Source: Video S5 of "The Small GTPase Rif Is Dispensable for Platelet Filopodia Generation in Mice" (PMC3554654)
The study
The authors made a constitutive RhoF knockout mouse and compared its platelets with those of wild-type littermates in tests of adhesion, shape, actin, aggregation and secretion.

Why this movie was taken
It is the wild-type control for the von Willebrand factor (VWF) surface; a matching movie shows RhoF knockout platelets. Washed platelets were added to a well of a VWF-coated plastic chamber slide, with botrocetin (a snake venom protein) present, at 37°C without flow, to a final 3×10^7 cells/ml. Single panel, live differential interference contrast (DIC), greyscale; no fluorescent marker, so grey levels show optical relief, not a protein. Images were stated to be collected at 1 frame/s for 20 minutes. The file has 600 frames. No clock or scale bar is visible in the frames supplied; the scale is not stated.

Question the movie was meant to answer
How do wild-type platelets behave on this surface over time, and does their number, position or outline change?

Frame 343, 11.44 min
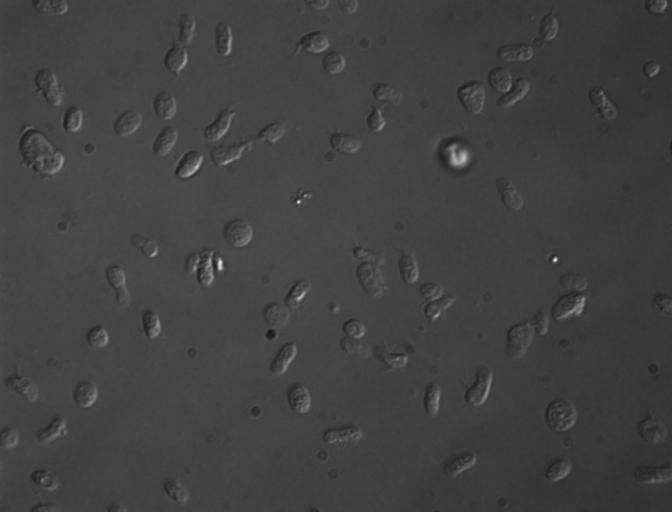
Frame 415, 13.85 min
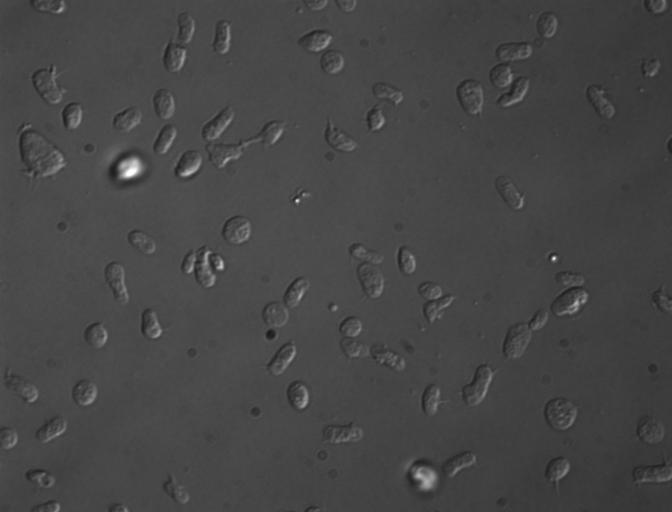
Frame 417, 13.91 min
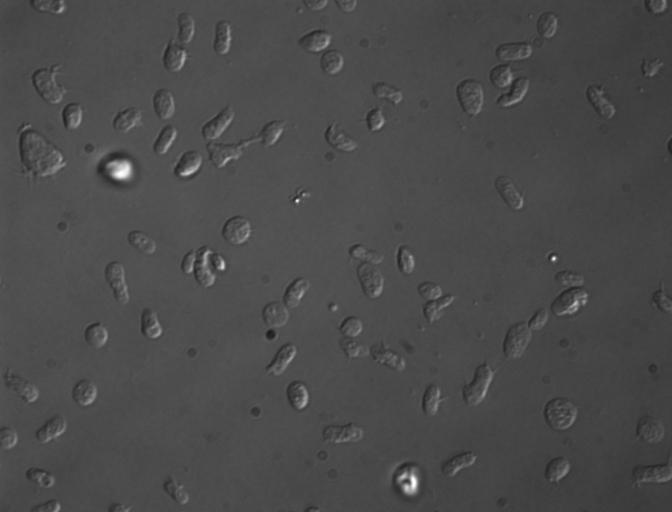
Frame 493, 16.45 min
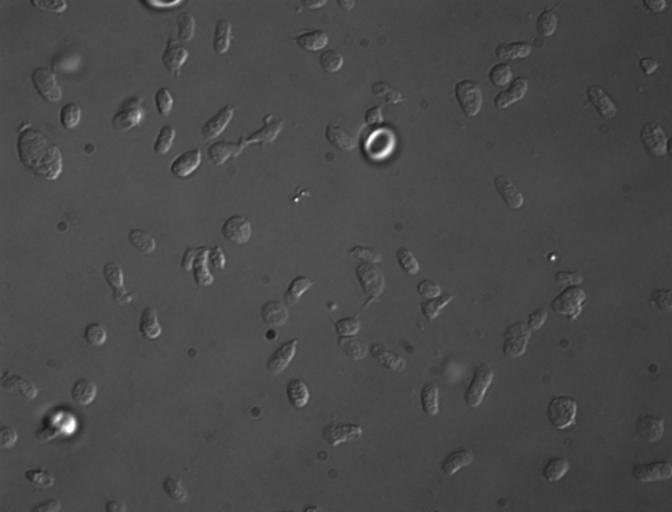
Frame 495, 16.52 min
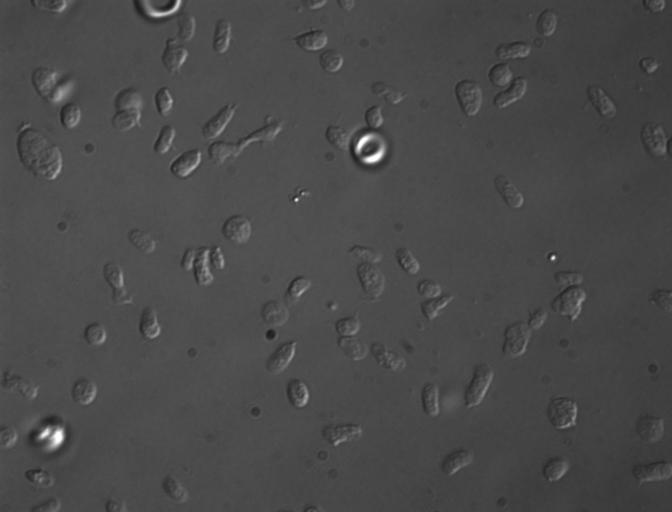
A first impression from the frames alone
Some late arrivals extend filopodia sooner after capture than most early arrivals. Seen: the first newcomer has fine processes within a minute of contact. The second, held from about 17.1 min, has a long process by about 18.2-18.8 min. Many platelets captured in the first two or three minutes wait several minutes, although the tail-bearing and dumbbell-associated cells respond fairly early. Counterexample: a round lower-right platelet bound by about 7.2 min waits until about 14.8 min for clear spikes. Inference: soluble agonists building up in the well, or activation in suspension, could prime late cells. The sample is very small.

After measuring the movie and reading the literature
Late platelets are not clearly faster to sprout
Two of eight late-landing platelets put out thin processes within about a minute, but so did up to three of fifty early ones, five of the eight late ones showed none for certain, and no dependable link between landing time and response time could be shown.

Do platelets that reach the VWF surface late sprout filopodia sooner after capture? The decisive tests, blind scoring in replicates and apyrase or fresh medium, cannot be run here. The one comparable movie went the other way.

The two named cells behave as described. The central newcomer tumbles at its site from about frame 281-285 and shows its own process at 313-316, about a minute after first contact; one line beside it may belong to a neighbour. The upper-left newcomer is held from about 509 and has a process by 541.

As a trend, the claim is weak. I followed 50 platelets captured by frame 206 and eight captured after 280. The first eight to settle waited about 6-14 minutes, but among arrivals from 20 to 206 delay did not fall with arrival time (rho 0.11). Of the eight late arrivals two responded within about a minute, a third in about 90 s, and five gave no definite process before the movie ended. A cell captured near 188 stayed smooth for twelve minutes.

Sampling made much of the contrast. A platelet captured near 142-150 put out a clear process at 180-184 and withdrew it by 186, a delay of about a minute, like the two late cells. Another, captured near 82-90, had a fine line at 96 and a clear process by 136. Coarse strips had dated both later. Correcting six early cells cut the late-versus-early statistic from z 3.2 to 2.1; without the two cells that prompted the claim it is 0.25. Late cells also have short follow-up, so only fast responses could be seen.

Some numbers run against my reading. The rescored z is still nominally positive. Within 45 frames, 3 of 8 late and 3 of 50 early cells had responded, and one ambiguous late cell could add to that. Scoring was unblinded. A modest effect in this movie is therefore not excluded.

The cause is untested. A well-wide signal fits poorly with about 15 of 51 adherent platelets scored quiet when the first newcomer responded, unless adherent cells are desensitised. In the knockout VWF movie 11 isolated late cells were, if anything, slower than 14 early ones (rough). Activation before capture or contact with active neighbours may matter in single cells.

The paper reports end-point morphology and equivalent time periods only. ADP and thromboxane support for GPIb signalling and transient early filopodia on other ligands are known. The best reading is ordinary heterogeneity in response time; faster late arrivals are not established.

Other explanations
1. Soluble agonist (ADP/TXA2) builds up and primes latecomers: about 10%. Untested: no inhibitor or medium change. For: secreted ADP and TXA2 support GPIb signalling (PMC3976279). Against: by first-pass scores about 15 of 51 adherent cells were still quiet when J responded at 313 (brief filopodia may have been missed in some), the early cells did not switch on together, no trend in arrivals 20-206, no repeat in S6. Desensitised adherent cells would escape this argument. Platelets were rested in indomethacin and apyrase; carry-over into the well is not stated.

2. Activation in suspension before capture: about 10%. For: cell l arrives with a tail at about 62. No clear process is resolved on J or t before capture, but both are tumbling and blurred then, so this is untested rather than excluded.

3. Local contact with an active neighbour: about 5% as the main cause, and not exclusive. For: J is joined by a filament to an active neighbour; t lies beside an active cell. Against: a late cell on a large active platelet gave no process in 100 frames, and p responded with no neighbour visible in its crop.

4. Focus or drift artefact: rejected for the processes themselves, which are sharp, move and recur over many frames.

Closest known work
Nearest opened: PMC7281675 (passages read), single-platelet live imaging on collagen IV and fibrinogen. Same: transient rapid early filopodia and only a fraction of cells progressing. Differs: other ligands and no delay against arrival time in the passages read.
PMC3976279 (passages read): GPIb-specific activation by echicetin; secreted ADP and TXA2 matter for aggregation and signalling, and it cites mouse botrocetin/VWF work with the same dependence. Same: receptor and proposed mediators. Differs: beads in suspension, fixed end-point spreading, no arrival-time test.
PMC4776100 (abstract opening only): dynamics of individual filopodia in spreading platelets; not opened.
Searches 28-30, 34 and 39 found no paper relating arrival time to filopodia delay. What would be left as new is that relation, and this movie does not establish it.

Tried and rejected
- Automated filament count in a ring around each cell failed: flat, low-contrast platelets were not segmented.
- Local motion energy shows the long quiet phases, but tumbling and passing cells mask onset, so onsets were checked by eye.
- First-pass delays from 16-frame strips gave a strong late effect (z 3.2). Rejected after finer sampling showed missed early filopodia.
- Automatic arrival times in S6 fail where cells are crowded or replaced; only isolated cells were scored, roughly.
- Exact frame duplication: not found.

